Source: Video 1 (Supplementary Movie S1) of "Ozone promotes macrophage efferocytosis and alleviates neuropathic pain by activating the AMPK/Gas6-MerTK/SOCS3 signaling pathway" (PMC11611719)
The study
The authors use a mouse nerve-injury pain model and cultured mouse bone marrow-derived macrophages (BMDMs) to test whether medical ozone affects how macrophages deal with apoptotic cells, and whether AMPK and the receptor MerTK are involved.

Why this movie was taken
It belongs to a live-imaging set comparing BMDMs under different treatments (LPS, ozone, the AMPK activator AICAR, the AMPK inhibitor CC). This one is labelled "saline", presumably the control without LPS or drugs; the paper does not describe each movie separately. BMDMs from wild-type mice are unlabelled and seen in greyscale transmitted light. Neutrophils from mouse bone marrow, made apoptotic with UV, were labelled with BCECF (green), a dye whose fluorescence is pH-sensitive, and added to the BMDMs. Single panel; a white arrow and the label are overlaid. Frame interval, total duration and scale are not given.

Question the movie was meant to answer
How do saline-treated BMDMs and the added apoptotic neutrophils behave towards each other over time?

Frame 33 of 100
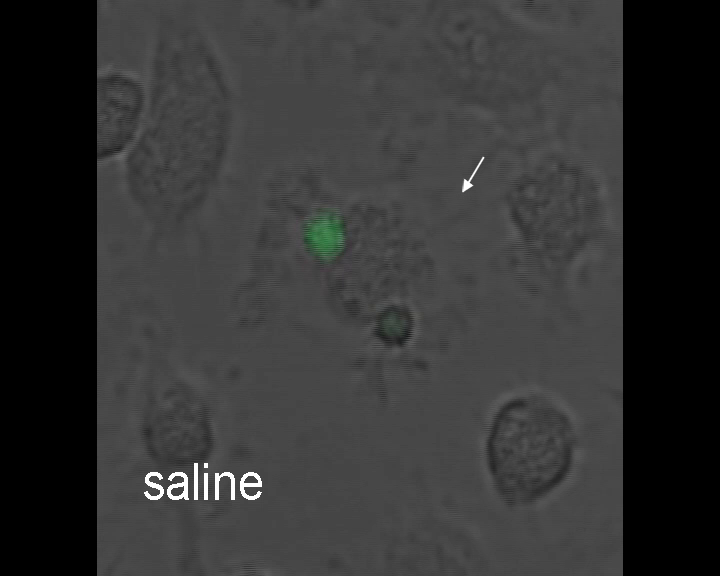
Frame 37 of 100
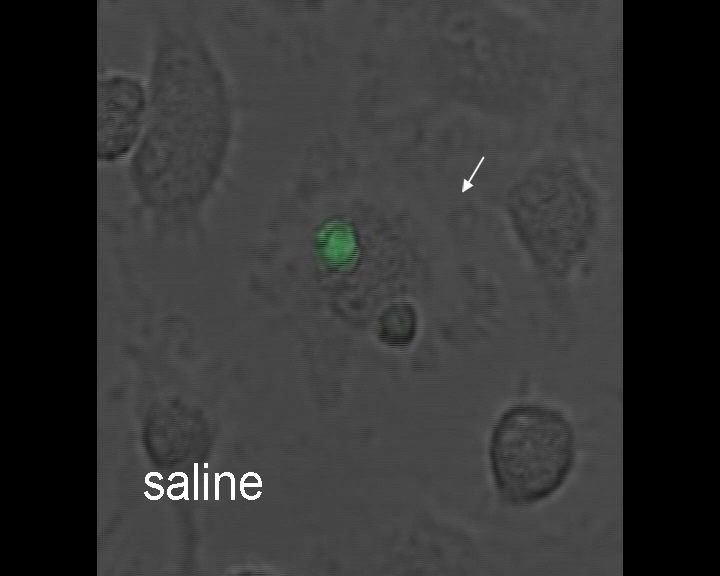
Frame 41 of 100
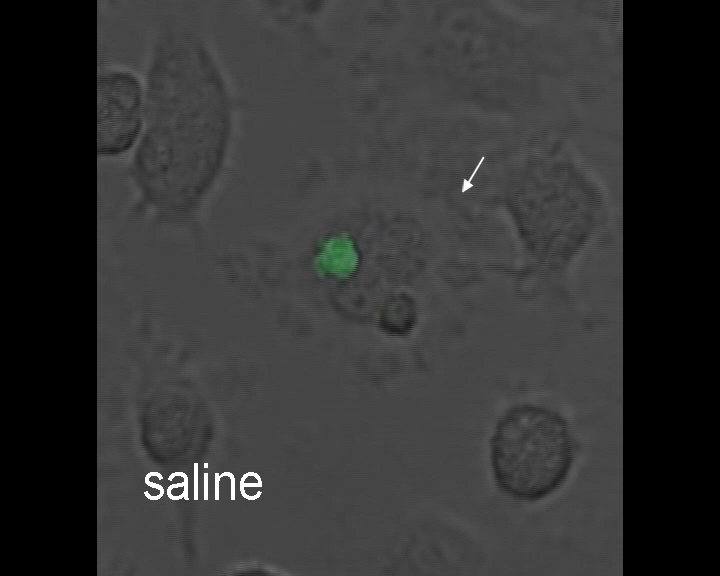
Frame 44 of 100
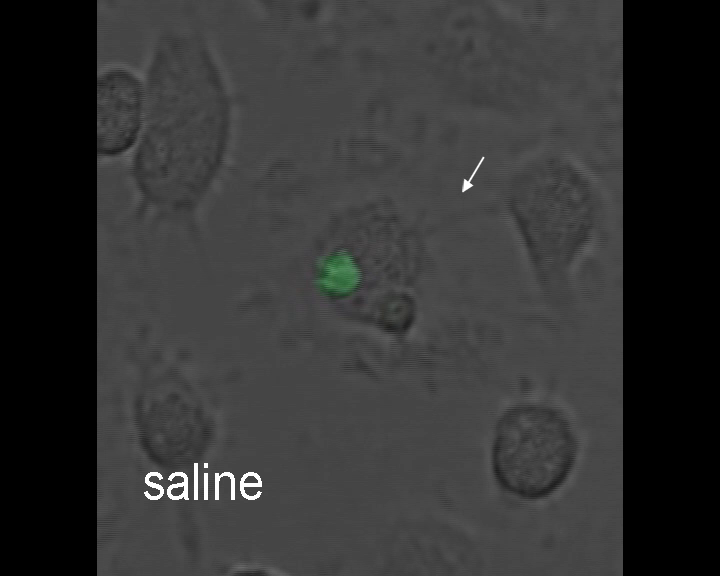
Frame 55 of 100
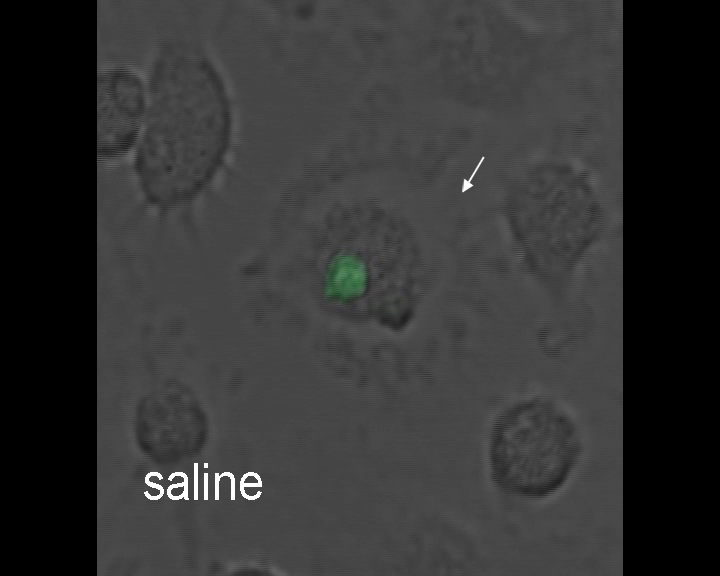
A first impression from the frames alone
Two corpses captured on opposite sides converge on one end of the cell body before either is clearly taken in. Frames: the first corpse moves from the far margin along the side of the granular body, mostly at frames 33-44, and ends beside the second corpse, which hardly moves. The vacuole there also stays almost still, so this is not whole-cell movement. The slide starts about when the second corpse's inner rim begins to pale. Inference: the macrophage may have a preferred uptake site, or uptake of one corpse may set up cortical flow that pulls in other surface cargo. Such coupling between corpses would be a form of cooperative efferocytosis. Chance rolling along the cell edge remains possible with one cell.

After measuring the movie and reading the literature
Dead cells slide together on one macrophage
In one control macrophage a captured dead neutrophil slides along the cell until it sits beside another, but a lone dead cell slides about as far in another movie and the only other clear pair moves apart, so nothing here shows that one dead cell draws in the other.

The deciding tests cannot be run here: there is no second saline movie, no actin or bead label, and no frame interval. Of two clear corpse pairs in the movies opened, one converges (this one) and one separates. That counts against the first reader's idea of a preferred uptake site, or of one uptake pulling in the other corpse.

The movement itself is real, in one macrophage. Corpse 1 travels 51 pixels between frames 31 and 44, more than its own diameter, and its separation from corpse 2 falls from 119 to 69 pixels, then to 52 by frame 58. A vacuole stays within about 10 pixels and a neighbouring cell within 3, so the stage did not move that far. The description needs correcting. There is an earlier leg of 23 pixels in frames 14-24. Corpse 2 moves too, 38 pixels against 73 over frames 14-58. Both approach the middle of the cell body. Corpse 2 had lost about 95% of its green by frame 33, so whether it was already partly enclosed is open; dye loss is not proof, since a corpse with no visible macrophage around it dims in S4.

The timing gives no clear trigger. Slide legs begin at frames 15 and 31; corpse 2's inner rim begins to pale at 34 (33-35). An earlier, unseen trigger remains possible.

In S7 a lone corpse moves 63 pixels in frames 19-34, or 51 after frame 24, without a partner. It is drug-treated, never engulfed and may be rolling, so it is an imperfect control. In S3 two corpses move from 73 pixels apart at frame 10 to about 110 and go in at opposite ends. Against my reading, the S3 left corpse moves 26 pixels toward its partner's side after the partner darkens, the lone corpse in S2 hardly slides for its first 60 frames, and corpse 1 heads more for the vacuole end than for the cell centre.

I think it about 70% likely that each corpse is moved and drawn in on its own account, and that two on a small body ended side by side. Seen: the paths. Inferred: the cause; actin flow is a guess.

A shared uptake site would be of a known kind. PMC5380344 describes the engulfment 'portal' proposal, and PMC13117700 and PMC1564038 show that targets on one macrophage affect each other. The source paper, in the text searched, Figure 3 and the supplement, does not mention the event. There is little reason to follow it up.

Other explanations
1) Preferred uptake site (portal) in this cell. For: 1 of 1 corpse 1 tracks ends near corpse 2 and the vacuole end. Against: the S3 pair goes in at opposite ends (1 of 1 other pair). About 0.12.
2) Uptake of corpse 2 sets up flow that pulls in corpse 1. For: second leg (31) and rim paling (34) are close; corpse 2's green fell before frame 31, so an earlier unseen trigger is possible; in S3 the left corpse moves 26 px inward over 30 frames after its partner darkens (mostly after frame 76, as it begins to be engulfed itself). Against: a first leg begins at frame 15, the second precedes paling, and a lone corpse in S7 slides a like distance. About 0.06.
3) Passive rolling or reshaping of the body under the corpse. For: S7 jumps 26 px in one frame (27-28), which looks like rolling; the main cell body is remodelling. Against: the vacuole is nearly still. About 0.12.
Stage drift, splice or tracking error: excluded at this size.

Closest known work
Nearest opened: PMC5380344. Its discussion says Nagata and colleagues proposed a 'portal', apoptotic cells often being engulfed at the same lamellipodial site where active Rac1 is recruited, and that PS-bearing vaccinia particles move along filopodia to the cell body before uptake. Same: shared uptake site and surface transport. Differs: the passages read do not describe a whole corpse sliding to another. The primary portal paper was not found by search.
PMC13117700 (opened): IgG needles and beads; engulfment polarises the macrophage, favours neighbouring and suppresses distant targets; bead positions shift after several engulfments. Fc targets, not corpses.
PMC1564038 (opened): two zymosan particles on opposite sides; a late second one waits for the first. No convergence in the passages read.
PMC7262594 (opened): fly macrophages lacking SCAR or Arp3 draw corpse pieces down filopods to the cell body.
PMC7612538 (opened): successive corpse uptake; no uptake-site analysis in the passages read.
PMC5299216 (abstract only): beads carried rearward on fibroblast lamellipodia.
Left as new: only the detail that a whole corpse slid beside another on 1 macrophage, with no evidence of a link.

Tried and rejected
Drift and splicing as the cause. Automatic segmentation of the cell body was unstable (4,000-15,500 px area), so an eye-estimated centre with 8 px sensitivity was used. In a check the S3 right-corpse track jumped onto the left corpse; discarded and redone with two-object assignment from frame 10, when the blobs are separate. The S3 top-left pair (about 54-57 px apart at frames 11-16, 67 px at frame 31) was examined and left out: cut by the frame edge. BCECF loss as proof of uptake: rejected, because in S4 a right-edge corpse dims with no macrophage visibly around it.

